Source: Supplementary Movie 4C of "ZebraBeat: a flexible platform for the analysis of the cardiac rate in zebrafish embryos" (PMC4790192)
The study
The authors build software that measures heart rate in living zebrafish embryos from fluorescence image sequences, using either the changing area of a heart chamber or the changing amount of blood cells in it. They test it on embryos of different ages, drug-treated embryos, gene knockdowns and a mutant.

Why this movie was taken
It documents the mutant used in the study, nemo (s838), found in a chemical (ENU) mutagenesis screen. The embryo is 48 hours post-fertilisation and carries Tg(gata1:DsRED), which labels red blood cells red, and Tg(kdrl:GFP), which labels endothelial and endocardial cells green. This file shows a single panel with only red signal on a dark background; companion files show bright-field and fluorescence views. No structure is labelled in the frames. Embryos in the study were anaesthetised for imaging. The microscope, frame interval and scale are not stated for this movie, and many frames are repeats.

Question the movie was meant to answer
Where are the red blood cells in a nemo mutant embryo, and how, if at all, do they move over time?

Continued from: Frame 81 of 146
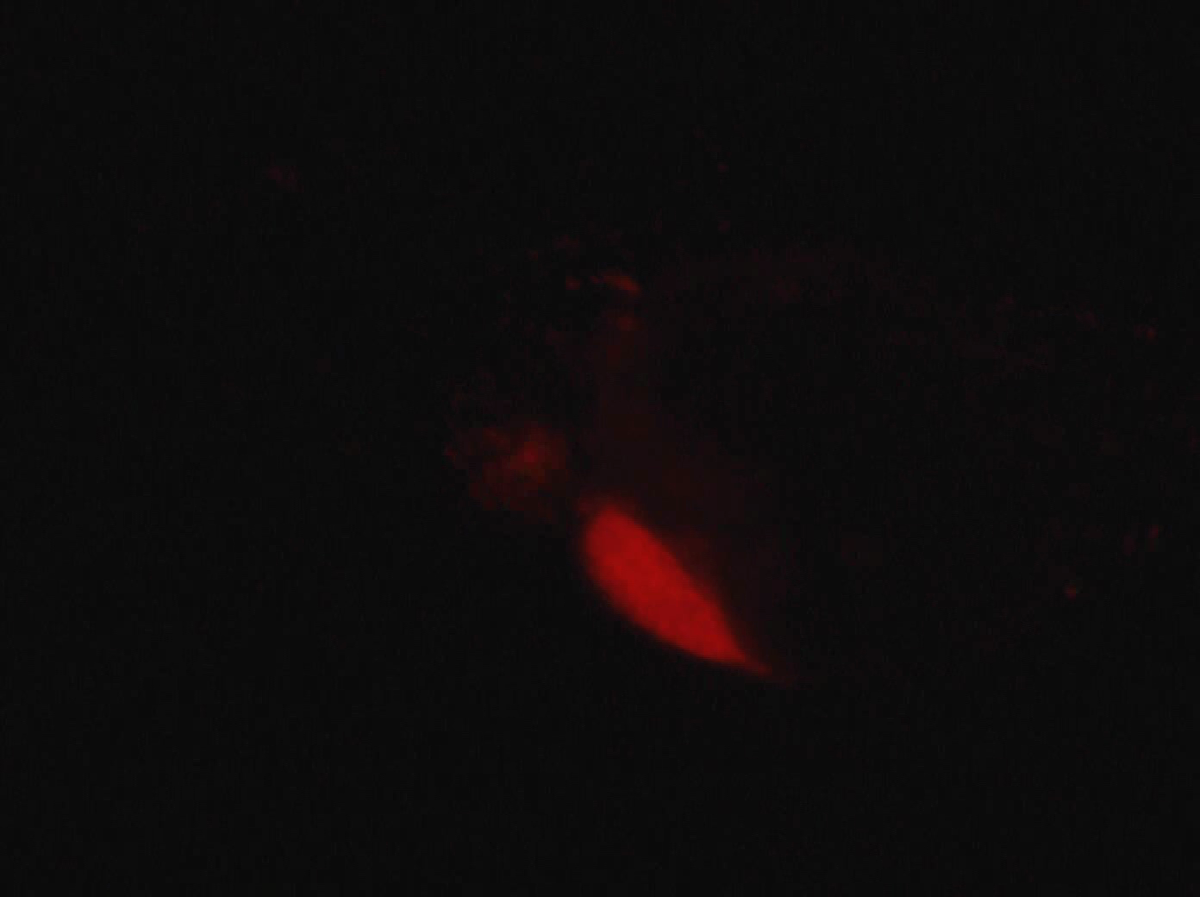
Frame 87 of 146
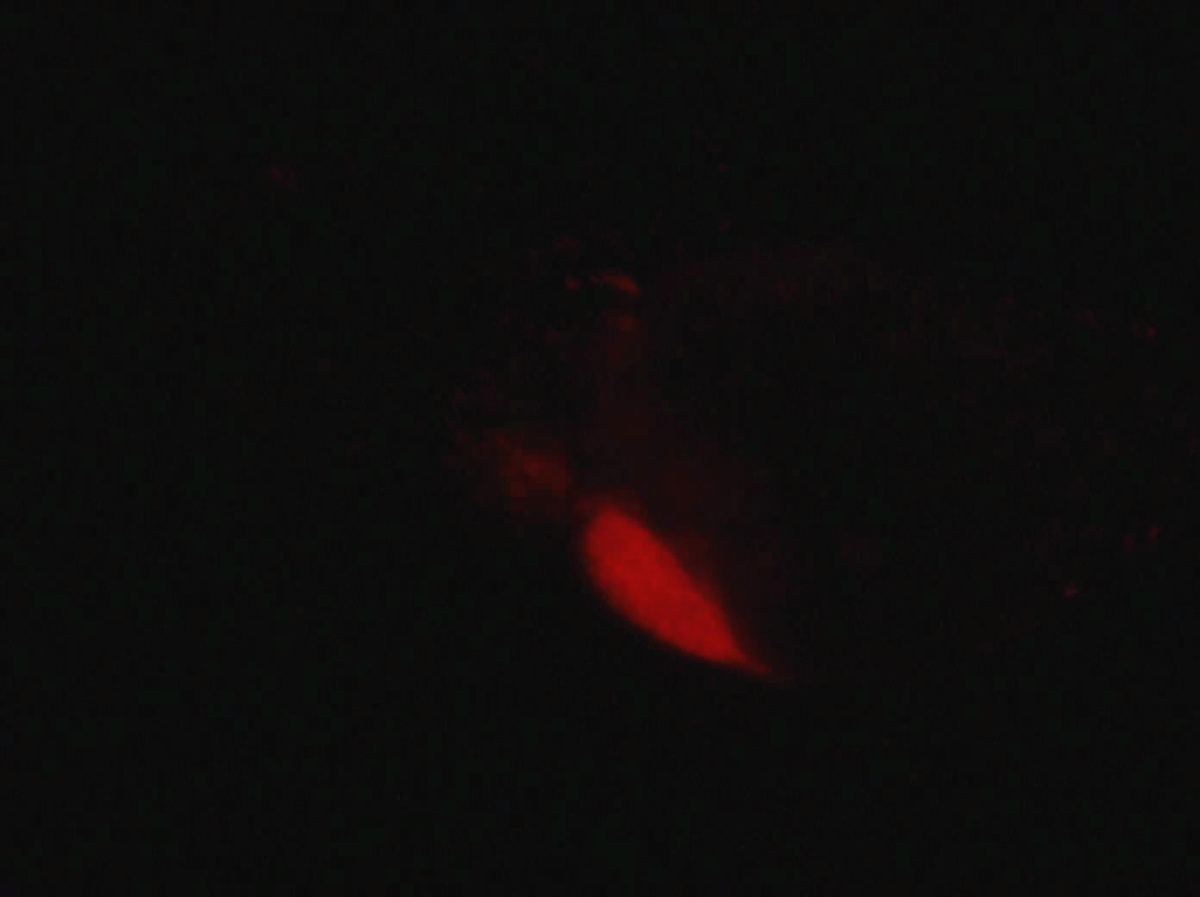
The chamber probably contracts again, and its few erythrocytes are once more pushed toward the venous inflow instead of onward. The group stays broad and grainy through frame 83, then by 86 and 87 has collapsed into a fainter oblique band. Its far side has thinned, while its brightest part now lies closer to the pool's blunt end, where a faint haze of signal has strengthened in the gap. Cells took much the same form at 44 and 75, and this recurrence suits a beating wall better than random drifting or a slow change of focus.

The shift toward the pool supports backflow through an inlet that does not seal, although a neighbouring chamber pushing this one aside could produce it too. Some of the dimming may be cells moving out of focus, so I cannot count how many left. The pool grows by only about 1%, much less than in the squeeze at 44, and the arc does not change, so this beat adds weak support at most and again produces no visible forward output.

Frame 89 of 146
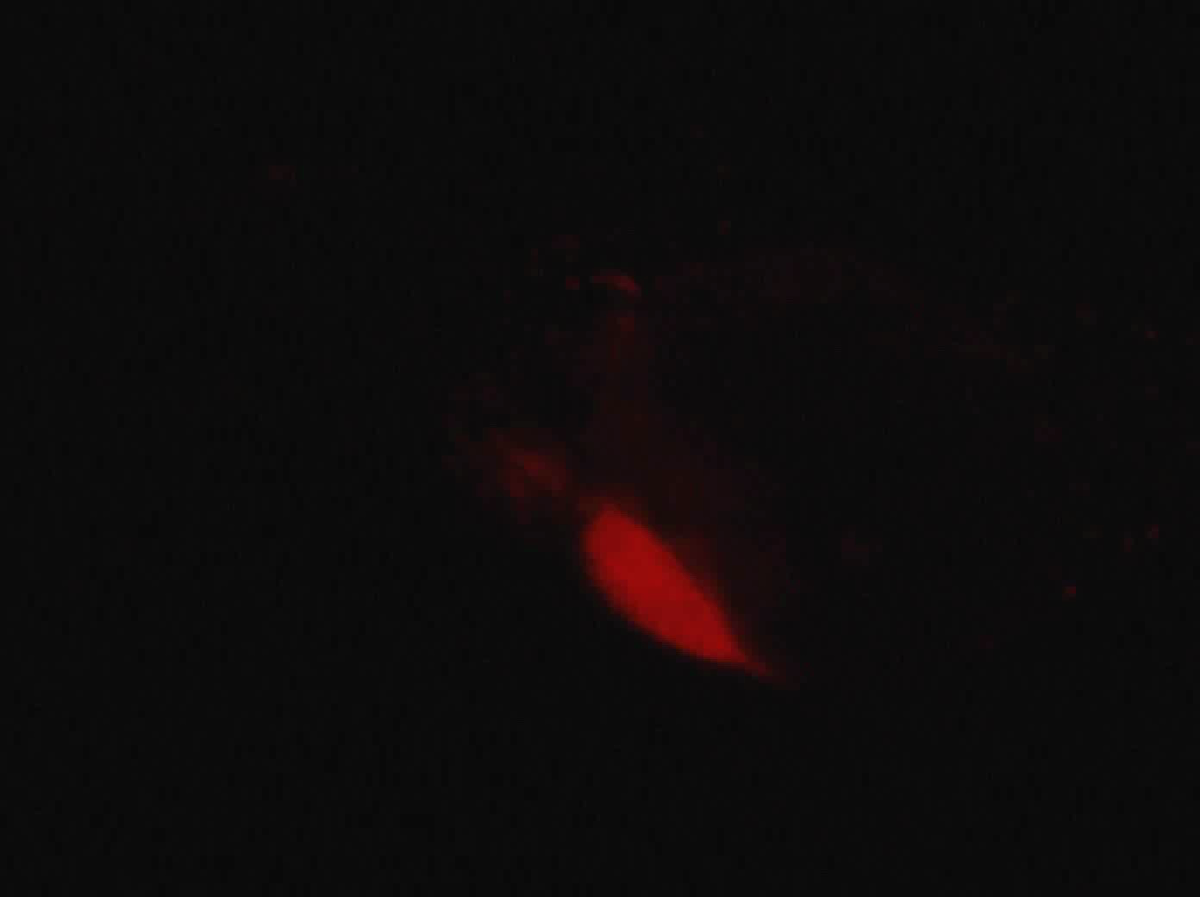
No new moment of the beat is shown here: the erythrocytes in the heart keep the oblique band of frame 87, with the brightest cells still on the side facing the pool. The streakier texture is a change of image compression across the whole picture, so I do not read it as cell movement. The picture is most likely a repeat, so it cannot show whether the chamber stays contracted or whether backflow continues, and the regurgitation suggested earlier is neither strengthened nor weakened.

The distribution of blood can still be read. A dim, steady track runs from near the arc, over the yolk, toward the pool. It lies where the companion endothelial view shows a faint kdrl:GFP-labelled strip, so it is probably the common cardinal vein, which normally drains to the venous inflow, holding few or out-of-focus erythrocytes; yolk autofluorescence could add to it. No erythrocytes are seen travelling along it.

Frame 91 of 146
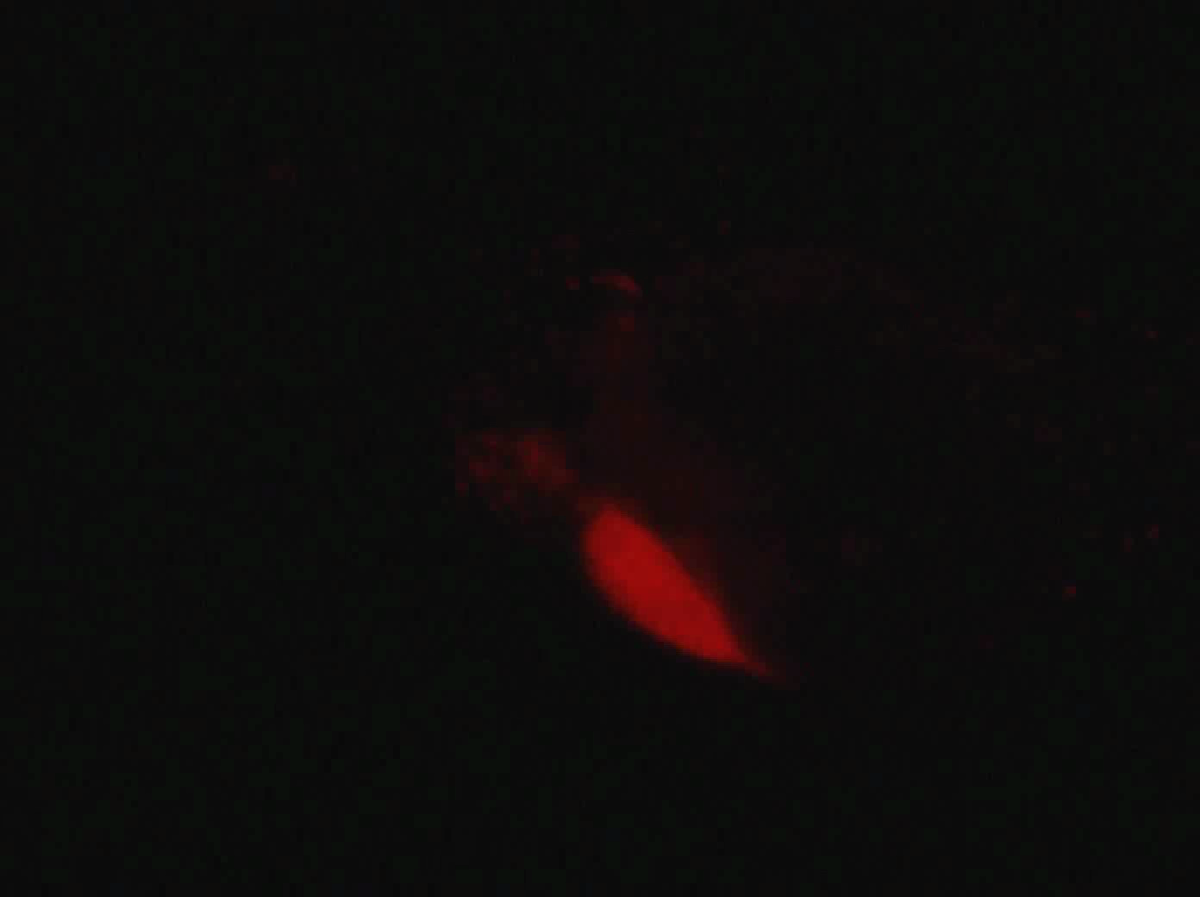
The chamber has probably begun to relax, letting its few erythrocytes spread back into the side away from the venous inflow. The cells keep their narrow oblique band through frame 90, then by 91 occupy a wider, grainy patch that reaches well beyond the far end of that band. The change comes in a single step, but repeated frames mean that its real speed is unknown.

The group regains some signal, while the haze at the pool's mouth does not visibly fade and the pool changes by less than 1%, too little to judge here. This release therefore neither supports nor weakens the idea that cells return from the inflow. The spreading cells may already have been in the chamber and have moved apart or come into focus. They could also have crossed into a second chamber, since the wall and atrioventricular canal are unlabelled. The arc is unchanged, so motion remains local, with no visible delivery to the vessels.

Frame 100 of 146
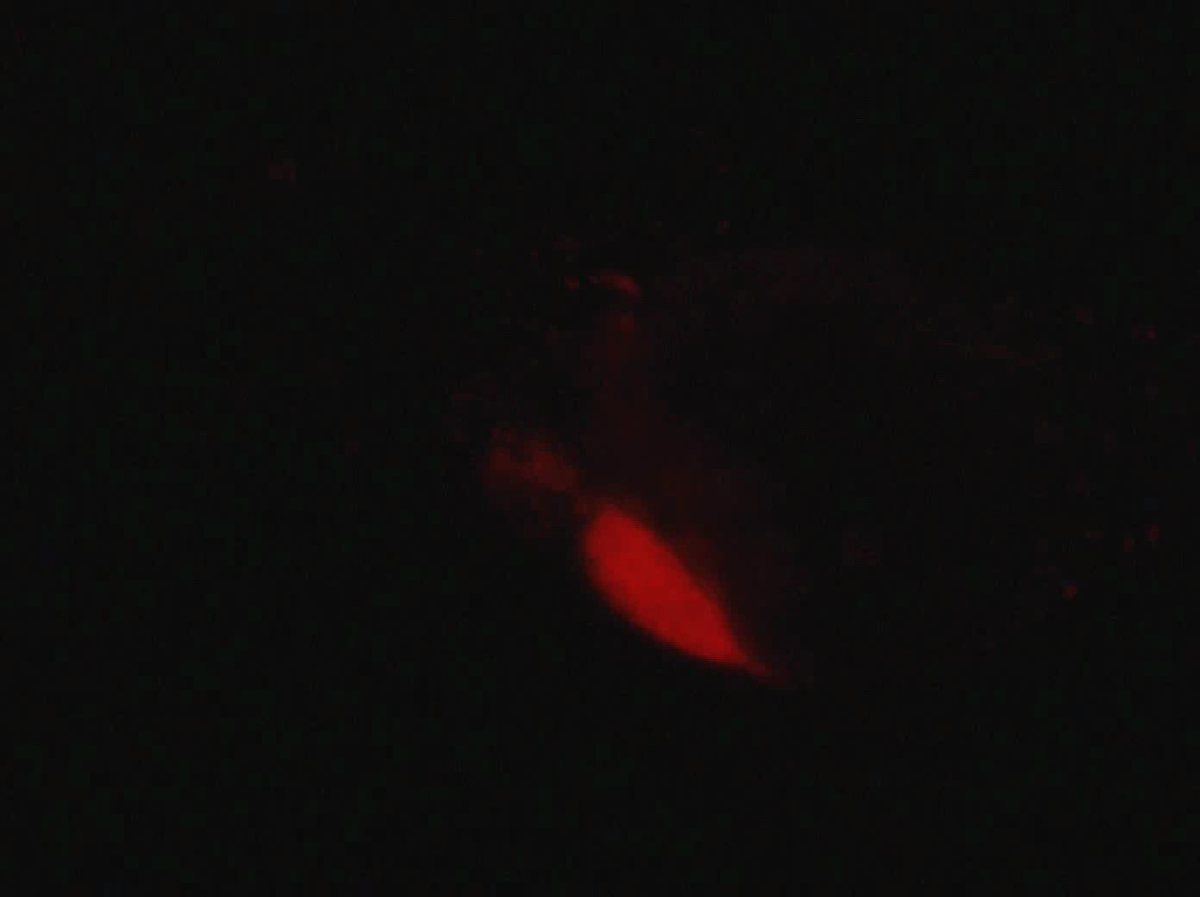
The heart chamber probably completes its relaxation and then contracts again, shuttling the same few erythrocytes back and forth. At frame 91 they still sit partly in an oblique band near the venous inflow. By 95 they fill a rounder, more even patch drawn back from the pool, and by 100 they are again a fainter band whose near end almost meets the pool's mouth. Frame 91 was therefore probably a partly relaxed stage, and the cycle seen earlier has repeated.

In the last step the far edge retreats while the near edge advances toward the pool, so the cells shift as well as being squeezed. The group loses about a quarter of its signal and the pool grows by about 2%, as in the earlier squeezes. Contraction pushing blood toward a leaky inlet would do this. So would a heart that displaces and deforms the pool as it moves, with some cells leaving focus; cells may also slosh between atrium and ventricle, because reversing flow at the canal is normal before valves form (PMC2773122). The haze at the pool's mouth shows no clear surge and the arc is unchanged, so the beat again yields no visible forward flow.

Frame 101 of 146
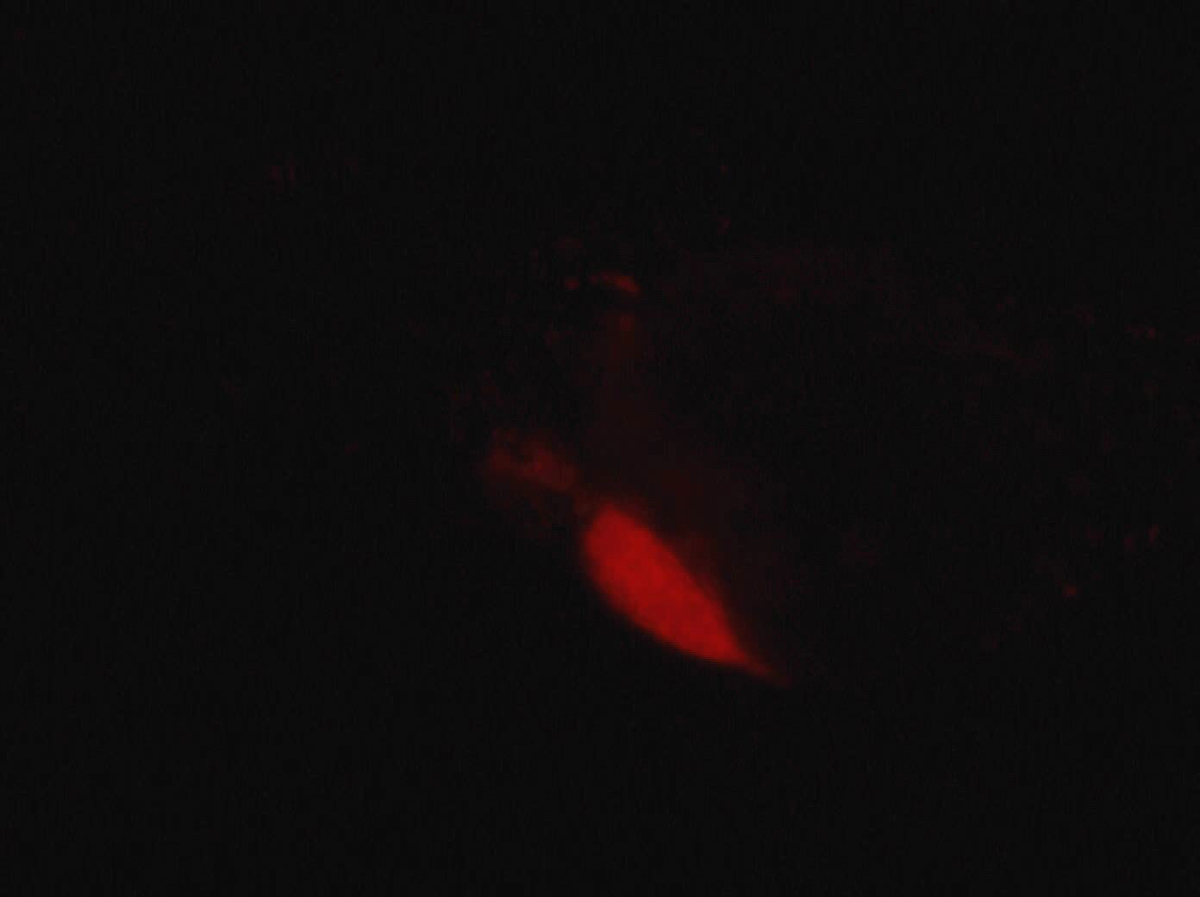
The system does not visibly change over this single step: the chamber stays in its narrowed state, and its few erythrocytes keep the same oblique band, with the near end close to the mouth of the packed pool. The slight smoothing of grain and dimming of faint spots occur across the whole picture, including empty background, so they reflect image encoding and not cells moving or leaving.

The haze between band and pool neither grows nor clears, so no erythrocytes are seen crossing the probable inlet in either direction. The pool's blunt end does not bulge, and its tapered far end does not lengthen convincingly. The arc and the faint track toward the pool also hold still. This is most likely a repeat of the same moment, so it neither tests the backflow idea nor shows how long the chamber stays contracted.

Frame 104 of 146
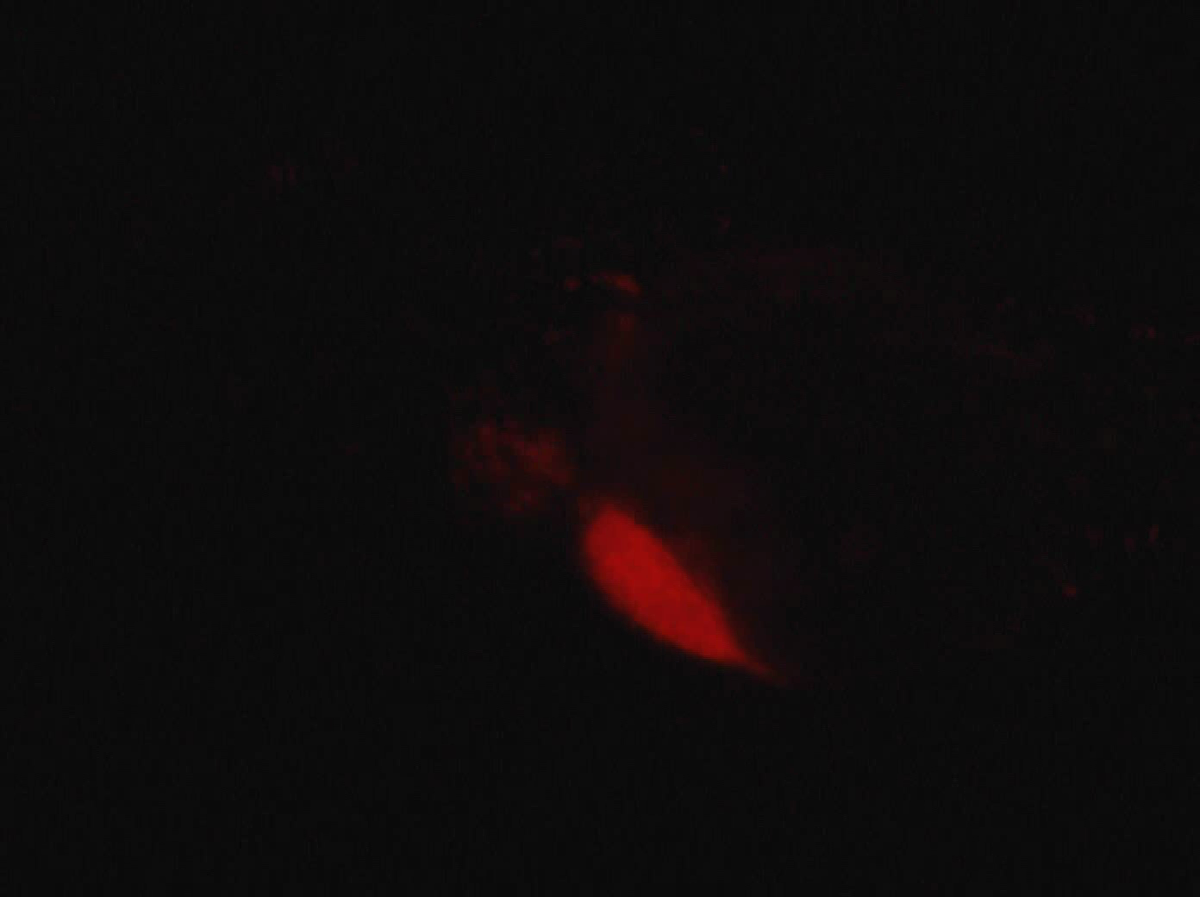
The chamber has probably relaxed again, giving its few erythrocytes room to separate. The oblique band of frame 101 has opened by 104 into a broad, grainy patch that extends farther from the venous inflow and has small clumps along its ventral margin. The cells spread mostly across and away from the band's axis, as expected if the whole space widens, and this wide state has now followed the narrow one several times.

Individual grains are also clearer than in the band. Cells may be less crowded or moving more slowly late in relaxation, though better focus would look the same.

The near edge draws back, the gap to the pool darkens a little, and the pool shrinks by about 3% while the group gains about a quarter in signal. A few cells might therefore have returned from the inlet, or the pool may simply have recoiled as the heart relaxed; none can be followed across, and the haze at the mouth remains. The arc is unchanged. No discrete bolus is seen, so the chamber probably also refills with plasma and its own redistributed cells.

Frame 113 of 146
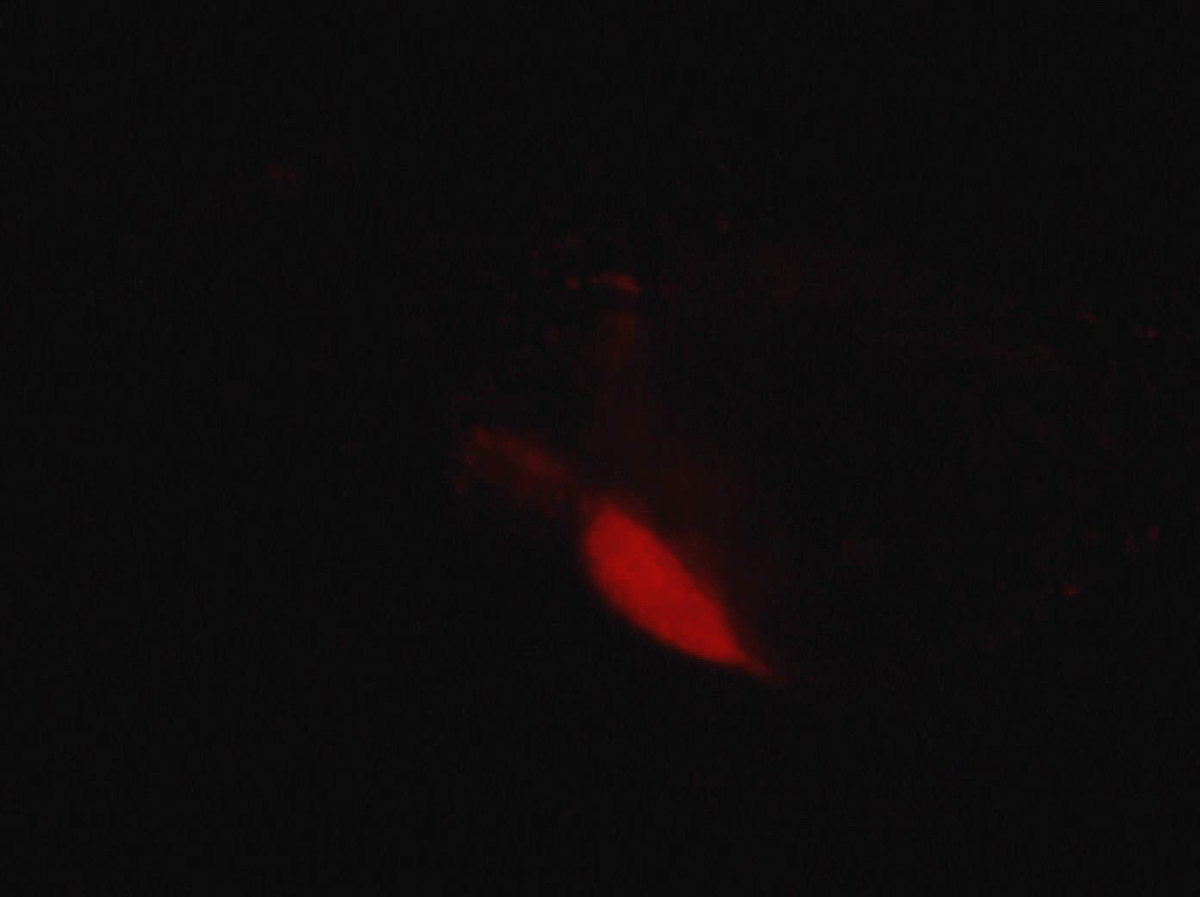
The chamber has probably contracted again, this time with its few erythrocytes pressed toward its dorsal wall as well as toward the venous inflow. The broad, grainy patch persists through frame 105. By 109 its ventral part has faded to a weak haze, leaving an oblique band along the opposite margin; 113 appears to repeat the same picture, so it does not show how long the state lasts. The narrowing is mainly across the band: its far end stays as far from the pool as before, while its near end reaches closer to the pool's mouth. A chamber flattening from one side would do this, as would a twist that carries the ventral cells out of focus.

The group dims by about an eighth and the pool grows by about 3%, the same pairing as in other squeezes, so this beat remains compatible with some backflow even though the cells do not move bodily toward the inflow. The haze at the mouth does not surge, and the arc stays unchanged. Contraction again rearranges cells locally without visibly ejecting them into a vessel.

